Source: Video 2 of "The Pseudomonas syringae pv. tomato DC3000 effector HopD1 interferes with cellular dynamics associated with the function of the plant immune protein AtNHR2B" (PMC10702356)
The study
The authors ask whether HopD1, an effector protein that the bacterium Pseudomonas syringae pv. tomato DC3000 delivers into plant cells, acts on the plant immune protein AtNHR2B. From earlier work, AtNHR2B is found in the cytoplasm, chloroplasts and small vesicles of unknown identity in the endomembrane system.

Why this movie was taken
It is one of a pair of time-lapse conditions, AtNHR2B-RFP alone (Video S1) and AtNHR2B-RFP together with HopD1-HA (Video S2). By its number this file should be the HopD1-HA condition; nothing printed in the frames confirms this. Leaves of four-week-old Nicotiana benthamiana were infiltrated with Agrobacterium to express the proteins transiently and imaged live 2 days later on a laser scanning confocal microscope. Red is AtNHR2B-RFP; HopD1-HA is not fluorescent. Single panel, 120 frames. Frame interval and scale are not given, and there is no clock or scale bar.

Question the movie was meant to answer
How are AtNHR2B-RFP-containing vesicles distributed, and how do they move, if at all, over time when HopD1-HA is co-expressed?

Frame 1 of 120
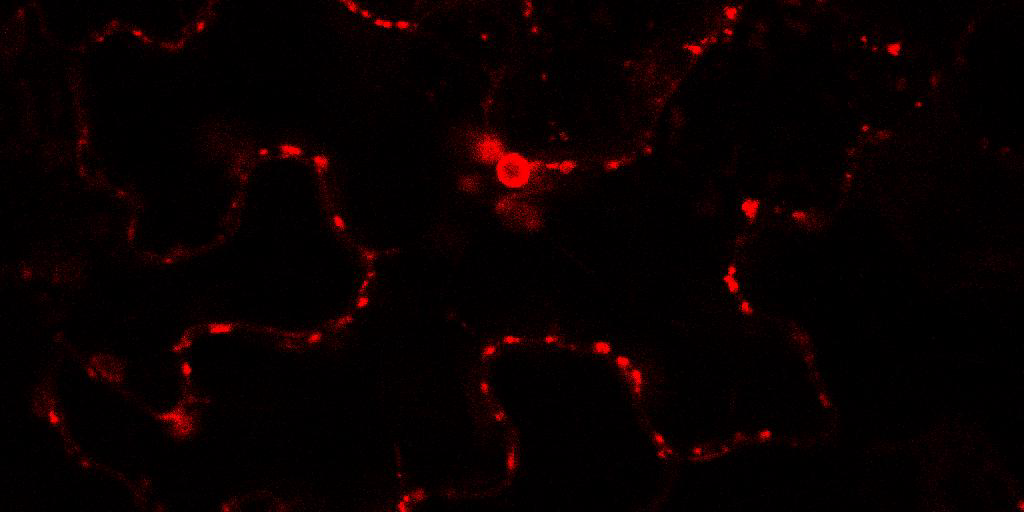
These are pavement cells of the leaf epidermis, interlocked like jigsaw pieces. In such cells a large central vacuole normally presses the cytoplasm into a thin layer against the wall, and myosin motors carry organelles along actin through that layer and through strands crossing the vacuole. AtNHR2B, an immune protein needed for resistance to nonadapted bacteria, is known to occupy cytoplasm, chloroplasts and unidentified endomembrane vesicles. The experiment asks whether HopD1, a bacterial effector, alters where those vesicles sit and how they travel; HopD1-HA is invisible, so its presence is inferred from the file number.

At this moment AtNHR2B-RFP is concentrated in discrete puncta strung along the lobed cell margins, joined by a faint, continuous signal that is probably cortical cytoplasm. Thin, faint strands leave this layer at the tip of the left lobe, beside the cluster at the lower edge and below the large ringed body, probably cytoplasm crossing the vacuole. The dark interiors fit vacuoles that exclude the protein. Neighbouring cells' cortical layers lie too close together to assign each punctum to one cell.

That ringed body, about four times as wide as a punctum, carries AtNHR2B-RFP in a bright rim around a dimmer core, as a plastid or another membrane-bound compartment would; diffuse patches beside it may be cytoplasm or plastids out of focus. Its identity is open without a second marker, and whether any of these structures move cannot be judged from one frame.

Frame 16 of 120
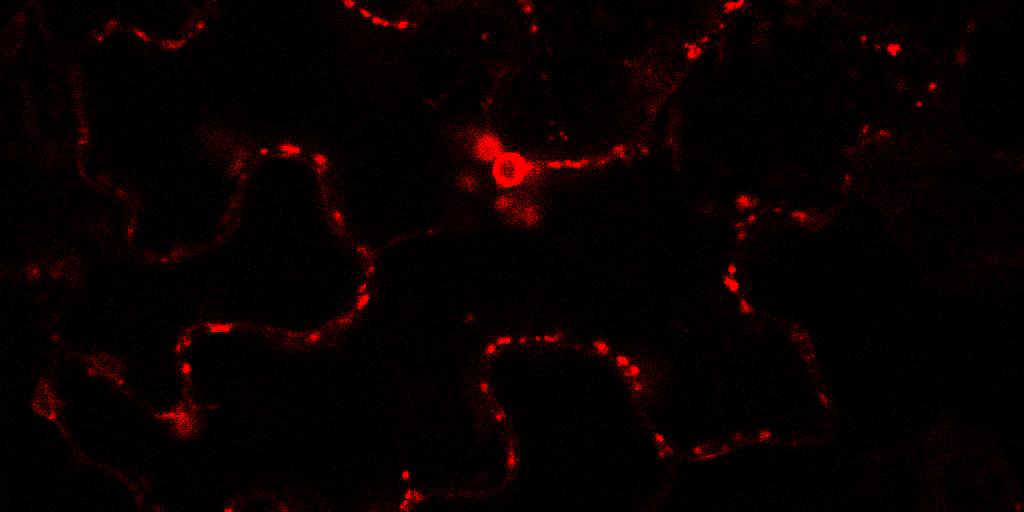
The cells hold most of their AtNHR2B-RFP puncta nearly in place, while a minority shift locally along the cortex or along strands. Many bright puncta on the lobed margins keep their positions throughout, so the field as a whole has not drifted. In contrast, the row beside the large ringed body rearranges into a more continuous string by about frame 11, and a compact cluster on the facing margin resolves into several separate puncta from about frame 9. That cluster probably consisted of vesicles lying close together that then spread apart, though fission or slight focal movement could look similar. At the lower edge a punctum steps off its cluster between frames 9 and 16, at the foot of the faint strand seen there in frame 1.

The strand at the tip of the left lobe, a short stub in frame 1, now reaches far into the cell interior and carries a small punctum, consistent with cytoplasm crossing the vacuole. The ringed body edges only slightly along its margin and keeps its dim core.

Tethering to the cortex, with short actin-myosin runs, would fit this mixture, but neither is labelled. One field without a frame interval cannot tie this limited mobility to HopD1.

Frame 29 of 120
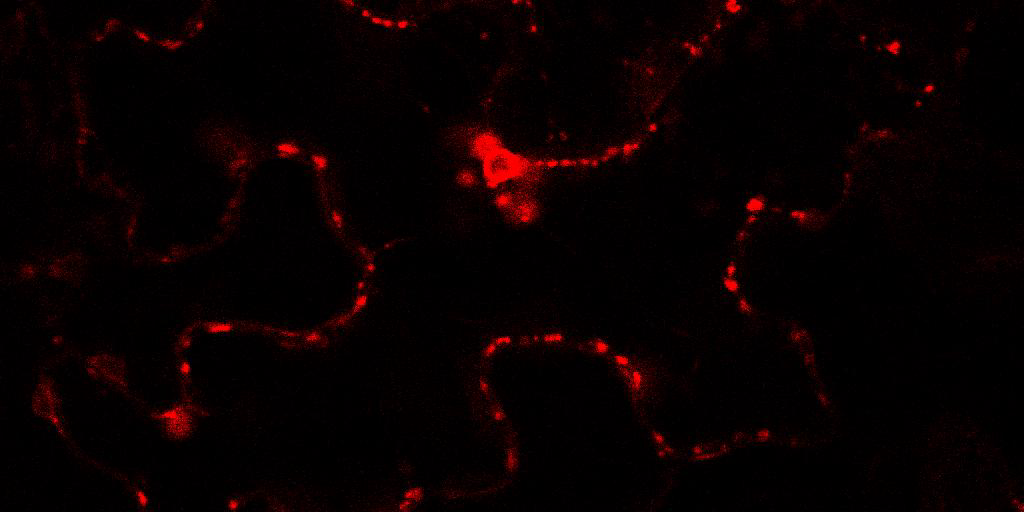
The cells are still rearranging AtNHR2B-RFP puncta locally, over a cortex that otherwise stays put. Next to the ringed body, the loosely clumped far end of the row opens by about frame 23 into a beaded line following the curved margin. Elsewhere puncta gather: neighbours on the opposite margin draw into a brighter spot by about frame 20, and the punctum that had stepped off the lower-edge cluster turns back after about frame 20 and touches the cluster again by frames 25 to 26. Such an out-and-back trip fits short actin-based runs along one strand better than one-way flow; contact cannot be told from fusion here.

The ringed body deforms from round to angular from about frame 18, its core narrowing. A stiff coated particle is therefore less likely than a soft compartment pressed by surrounding cytoplasm, though a slight change in focal plane could also alter its outline.

The strand from the left lobe shortens after frame 17 but persists, and at frame 29 a bright punctum sits near its base. No widespread streaming of puncta appears.

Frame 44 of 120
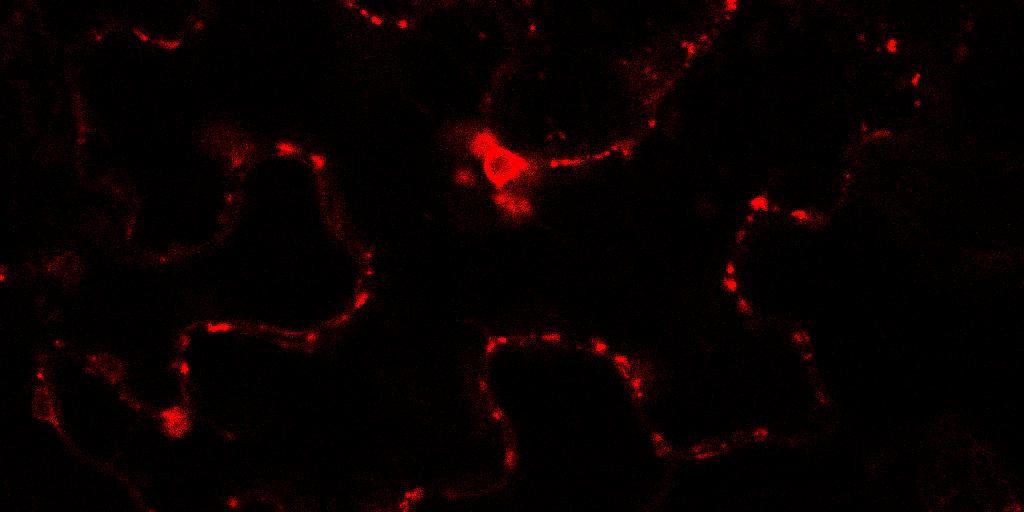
The cell sends one AtNHR2B-RFP punctum out along the strand from the left lobe while most others stay anchored along the cortex. The punctum lies near the strand's base at frame 29, moves about five punctum widths into the cell interior by frame 33, then stops and dims by about frame 39. A directed run that ends in a pause is what actin-myosin transport would give. The strand fades over the same frames to almost nothing by about frame 40.

Beside the ringed body, the beaded row first closes into a shorter, denser string, separated from its far cluster around frames 34 to 37. Puncta then partly refill that gap by frame 44, while a clearer space is left next to the ringed body. Such reversals fit brief runs and pauses along actin or local cytoplasmic flow better than steady streaming, although small focal shifts could contribute. The ringed body's core rounds up again, so its angular phase was temporary, as expected of a deformable compartment or a change in optical section. A once-diffuse patch on the upper margin becomes more granular, while a punctum on the left lobe fades; vesicles moving through the thin focal plane could explain both.

Most puncta on the right-hand lobe barely move, so mobility differs between neighbouring cortical stretches.

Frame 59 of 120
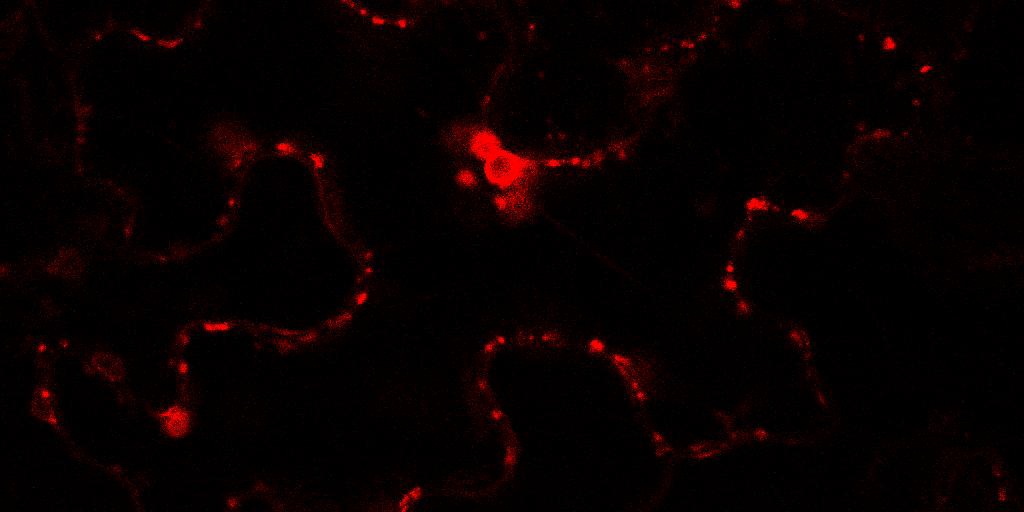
The cell next to the ringed body swings and lengthens a cytoplasmic strand across its vacuole. A faint line carrying AtNHR2B-RFP has left the body's diffuse flank since frame 1; it now shifts sideways by about a punctum's width, brightens, and runs far into the dark interior by frame 57, where it remains at frame 59. Sideways sliding of this kind suits a cytoplasmic strand, whose actin bundles can move across the vacuole, although a strand tilting into the focal plane would also look longer. In plant cells such strands often radiate from the cytoplasm around the nucleus, so a nucleus with clustered plastids joins the candidates for this assembly. Its core stays dim while the adjoining bodies become rounder and more distinct, and the patch below becomes more diffuse.

Along the neighbouring row, a nearly continuous bar separates into individual puncta by frame 54, probably vesicles spreading apart. At the lower right margin, a bright punctum appears by frame 51, looks double at frames 53 to 54 and is largely gone by frame 57, leaving faint branched signal; passage through the focal plane or transport along a strand could explain this.

Most other cortical puncta hold position, so movement remains local.

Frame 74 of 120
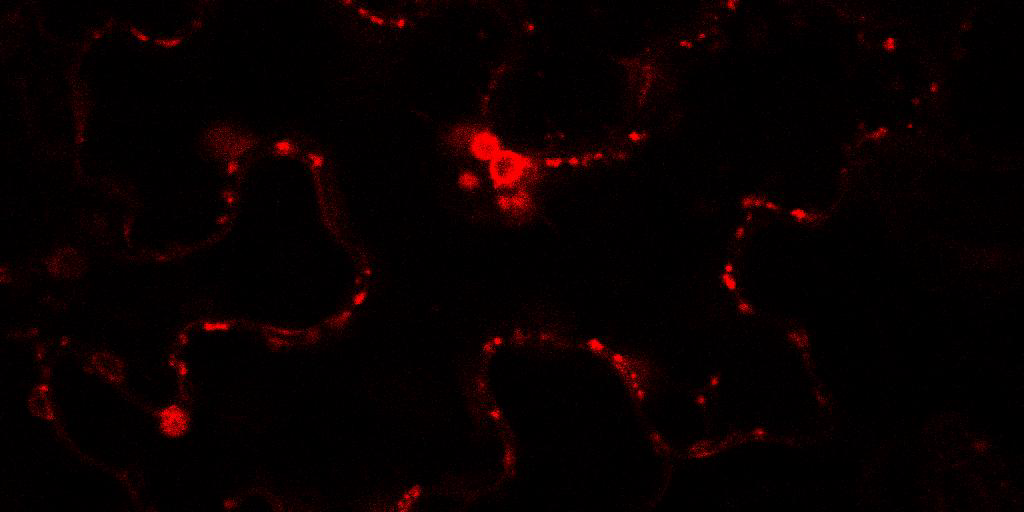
The cell moves AtNHR2B-RFP puncta along a branched cytoplasmic strand through its vacuole, and they converge from two sides. A faint line links the diffuse flank of the lower lobe to the branched signal above the lower right margin by frame 61. One punctum appears partway along it at frame 62 and travels away from the lobe until about frame 69, while another climbs from the lower right margin by frames 61 to 66. They gather in a compact cluster at the branch point by frames 70 to 72, and by frame 74 two separated puncta remain while the strand is barely visible. This supports the earlier idea of transport along a strand there, although a strand tilting through the focal plane would also make puncta appear and vanish.

The long strand from the ringed assembly breaks up at frame 64 and is essentially lost by frame 67. It had been present since frame 1, so such a link can persist for a long stretch and then go within a few frames, by disassembling or leaving the focal plane. The patch below the ringed body resolves into distinct rounded bodies, plausibly clustered plastids. The adjoining row gains a bright punctum at its far end by frame 74.

Most puncta on the right-hand lobe still hold position, so mobility may depend partly on whether a punctum sits on a strand or at the cortex.

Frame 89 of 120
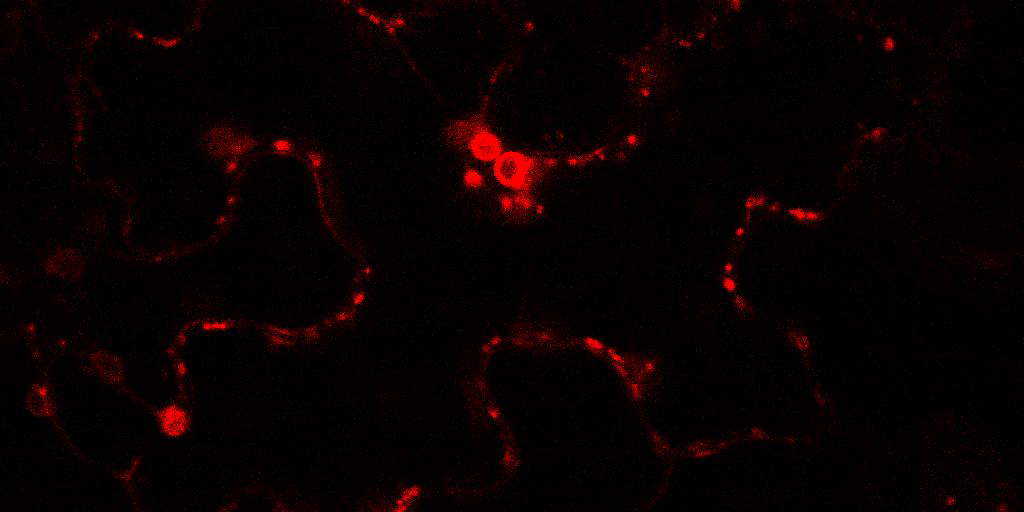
The cell shuttles AtNHR2B-RFP puncta both ways along the strand beside the lower lobe. The separated pair is lost at frame 75, leaving a faint strand, and a punctum reappears near the lobe by frames 77 to 79. It moves away from the lobe until about frame 82, dimming as it goes. Another punctum shows just off the lobe at frame 86, holds slightly farther out at frames 87 to 88 and drops back to the diffuse flank by frame 89. Whether these are the same vesicles is uncertain, since the strand also shifts through focus, but reversals on one line suit motors engaging and detaching better than steady flow. In the lower right cell a separate body creeps, stretches until it looks double, steps farther between frames 81 and 84, then slows, as stop-and-go actomyosin transport would.

The body touching the ringed one now shows its own dim core. Two similar rims weaken my suggestion that the ringed body is a nucleus and favour plastids or enlarged compartments, although focus could expose a core. A strand links this assembly to the upper margin by frames 86 to 89, and a small punctum appears at its lower edge from frame 84.

Most right-hand cortical puncta remain in place.

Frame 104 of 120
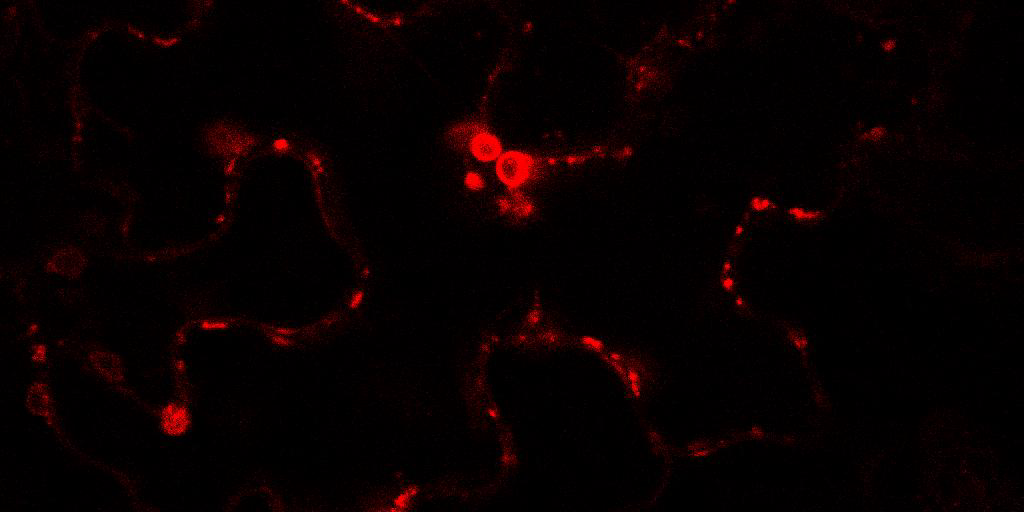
The cell builds up cytoplasm at the foot of a strand crossing its vacuole, probably along an existing actin track. A faint line already rises from the top of the lower lobe at frames 89 to 94. AtNHR2B-RFP then gathers at its base in a cone by frames 97 to 99, with a punctum at the strand's foot by frame 101 that persists at frame 104. The line preceding the puncta fits loading from the cortex, although a strand tilting into focus could look similar. Meanwhile the strand from the upper margin to the ringed bodies fades to a trace by frame 104.

The punctum beside the lobe's flank reverses once more, slightly farther out at frame 91 and back against the flank at frame 92, and is no longer separate by frame 94; the brighter flank from frame 97 could be delivery or focus.

The two ringed bodies keep dim cores, while puncta below them blur. At the corner of the right-hand lobe, diffuse signal becomes compact puncta by frame 104, but its neighbours stay fixed, as expected for cortical tethering.

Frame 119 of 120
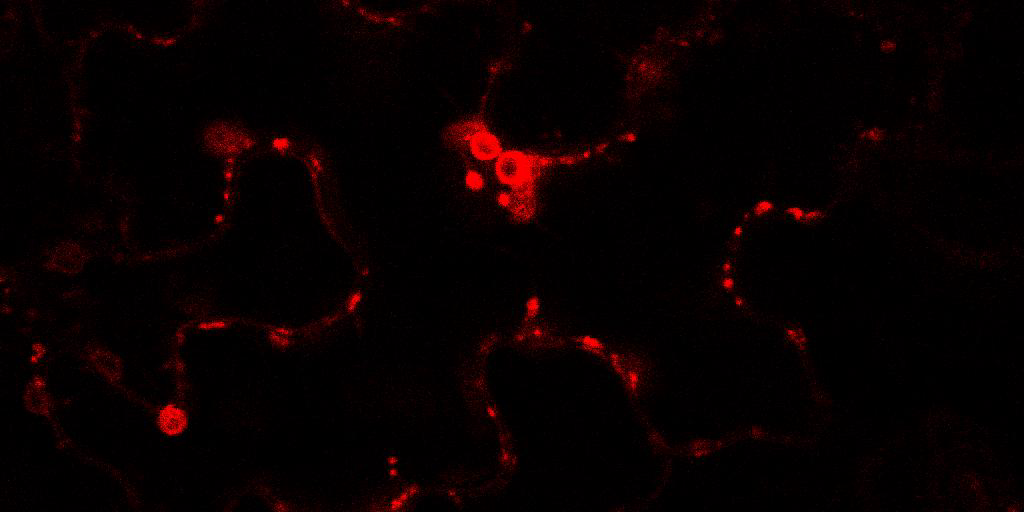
The cell moves AtNHR2B-RFP puncta from the foot of the lower lobe's strand toward the vacuole, then halts them. Puncta spread outward along it by frames 109 to 111, give way to one brighter body by frame 114, and that body barely advances through frame 119 while a smaller punctum sits nearer the base. This supports loading from the cortex followed by a pause, as in stop-and-go actomyosin transport; merging, crowding or focus could explain the brightening.

At the lower edge, a punctum buds from the cluster by frame 107, rejoins it around frame 110, and one stands clear of the cortex from frame 112; a second follows by frames 116 to 117. They lie where a faint strand stood in the first frames and where a punctum earlier went out and back, so the cell probably reuses this track or keeps it just out of focus. The diffuse signal beneath the lower ringed body becomes smoother but no brighter than in frames 21 to 35, so it is weak evidence that cytoplasm is collecting there.

Right-hand cortical puncta mostly stay put, so the movie ends with local, intermittent mobility along strands beside a nearly fixed stretch of cortex.

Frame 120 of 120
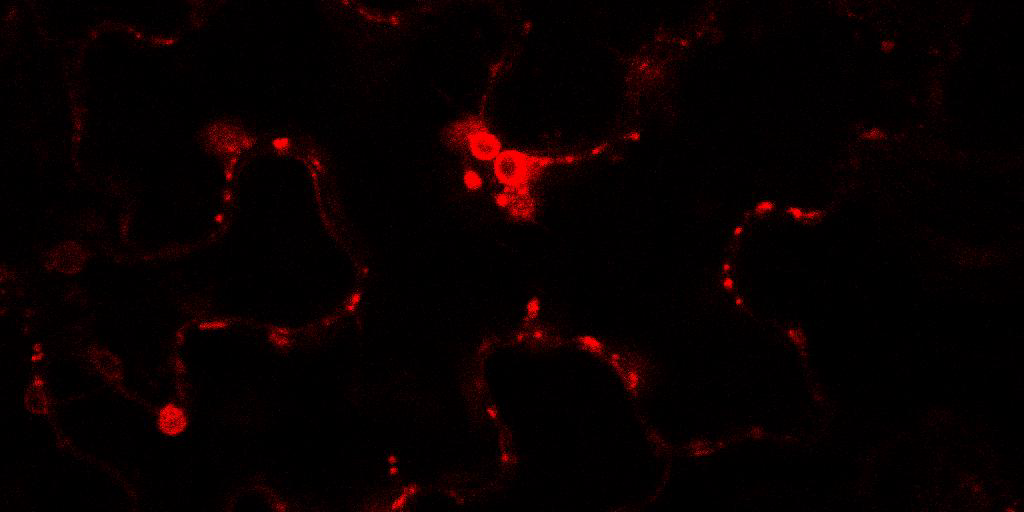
The cells show almost no net redistribution of AtNHR2B-RFP across this single interval. The body on the lower lobe's strand stays put, consistent with the pause I described, and the two puncta off the lower margin and those on the right-hand lobe also hold position. Only the row beside the ringed bodies changes its spacing: a small punctum midway along it is no longer separate, and its outer neighbour is brighter and slightly elongated. That could be a short step along the cortex bringing two vesicles together, but one frame cannot separate this from focal flicker. Both ringed bodies keep their dim cores, and their identity remains unresolved.

Overall, the movie shows AtNHR2B-RFP vesicles held along the cortex from frame to frame, with brief runs on strands and slow turnover of positions: about three quarters of puncta have one in the same place a frame later, but only about 40% do 40 frames later. In the companion movie of AtNHR2B-RFP alone the figures are about 44% and 15%, so its puncta are clearly more restless. Active but intermittent actomyosin transport probably underlies both. That difference fits restraint by HopD1, but one field per condition, with no stated interval or scale, cannot establish it.

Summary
These epidermal pavement cells hold most AtNHR2B-RFP vesicles nearly still from frame to frame in the thin cortical cytoplasm around the vacuole and move a minority in short bouts. Several puncta on the right-hand lobe stay nearly in place from frame 1 to frame 120, while the row beside the ringed body repeatedly bunches and spreads (frames 11, 23, 34 to 44, 54). Positions still turn over slowly: about 73% of puncta have one in the same place a frame later, and about 40% after 40 frames. Strands crossing the vacuole carry the clearest movements. A punctum runs about five of its own widths off the left lobe and stops (frames 29 to 33), puncta converge and then shuttle beside the lower lobe (frames 61 to 92), and others leave the lower edge and the lobe's top late on (frames 107 to 120). Strands can last: one beside the ringed body slides sideways from frame 1 and is lost by frame 67. Stop-and-go transport by myosin on actin, mixed with tethering, probably explains this, though neither was labelled and focal shifts could mimic some steps. Typical puncta dim by about a fifth; bleaching or focus could cause this, so it is not evidence of protein loss.

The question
The movie largely answers the descriptive question. AtNHR2B-RFP puncta line the lobed cortex, with a few on strands and larger bodies clustered at one margin; movement is local, intermittent and often reversed, with no widespread streaming. The companion movie of AtNHR2B-RFP alone gives a comparison: only about 44% of its puncta have one in the same place a frame later, and about 15% after 40 frames, with puncta visibly travelling along cortex and strands. Vesicles here are therefore less mobile per frame, as expected if HopD1 restrains them. This does not prove it: HopD1-HA is invisible and its presence inferred from the file number, each condition is one field, cells differ in how much cytoplasm is in view, and without interval or scale no speeds follow. Mostly non-directed motion is also normal: in N. benthamiana epidermis, organelles averaged only 2–7% of their time in linear runs (PMC13680970). Replicate cells at a stated interval, with an unrelated HA-tagged protein as control, would decide it.

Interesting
First, AtNHR2B-RFP marks rims around dim cores in a cluster where strands converge (frames 1, 104, 120). These bodies are about four times as wide as a punctum and may be plastids, perhaps gathered near a nucleus as in some stress and immune responses (PMC10632781), or enlarged endomembrane compartments. A similar bright body with a dim core lies beside a larger, dim, nucleus-like disc in the AtNHR2B-RFP-alone movie, so such clusters probably do not require HopD1. Confidence in the rims is high, in their identity low. Chlorophyll autofluorescence with nuclear and tonoplast markers would test this.

Second, neighbouring puncta differ in mobility, fixed on the right-hand lobe but mobile near strands. Fixed puncta might sit at plasmodesmata or ER–plasma membrane contact sites. Confidence in the difference is moderate, in the sites low. PDLP or VAP27 markers would test the sites; labelled actin, latrunculin B and dominant-negative myosin XI would test the transport.

Third, a diffuse patch at the lower left margin becomes a compact round body by about frame 40 and persists to frame 120, nearly as wide as the ringed bodies. A plastid coming into focus is the simplest reading; a growing compartment or an overexpression aggregate remains possible, and confidence in a real change is low. Z-stacks, chlorophyll imaging and native-promoter expression would help.

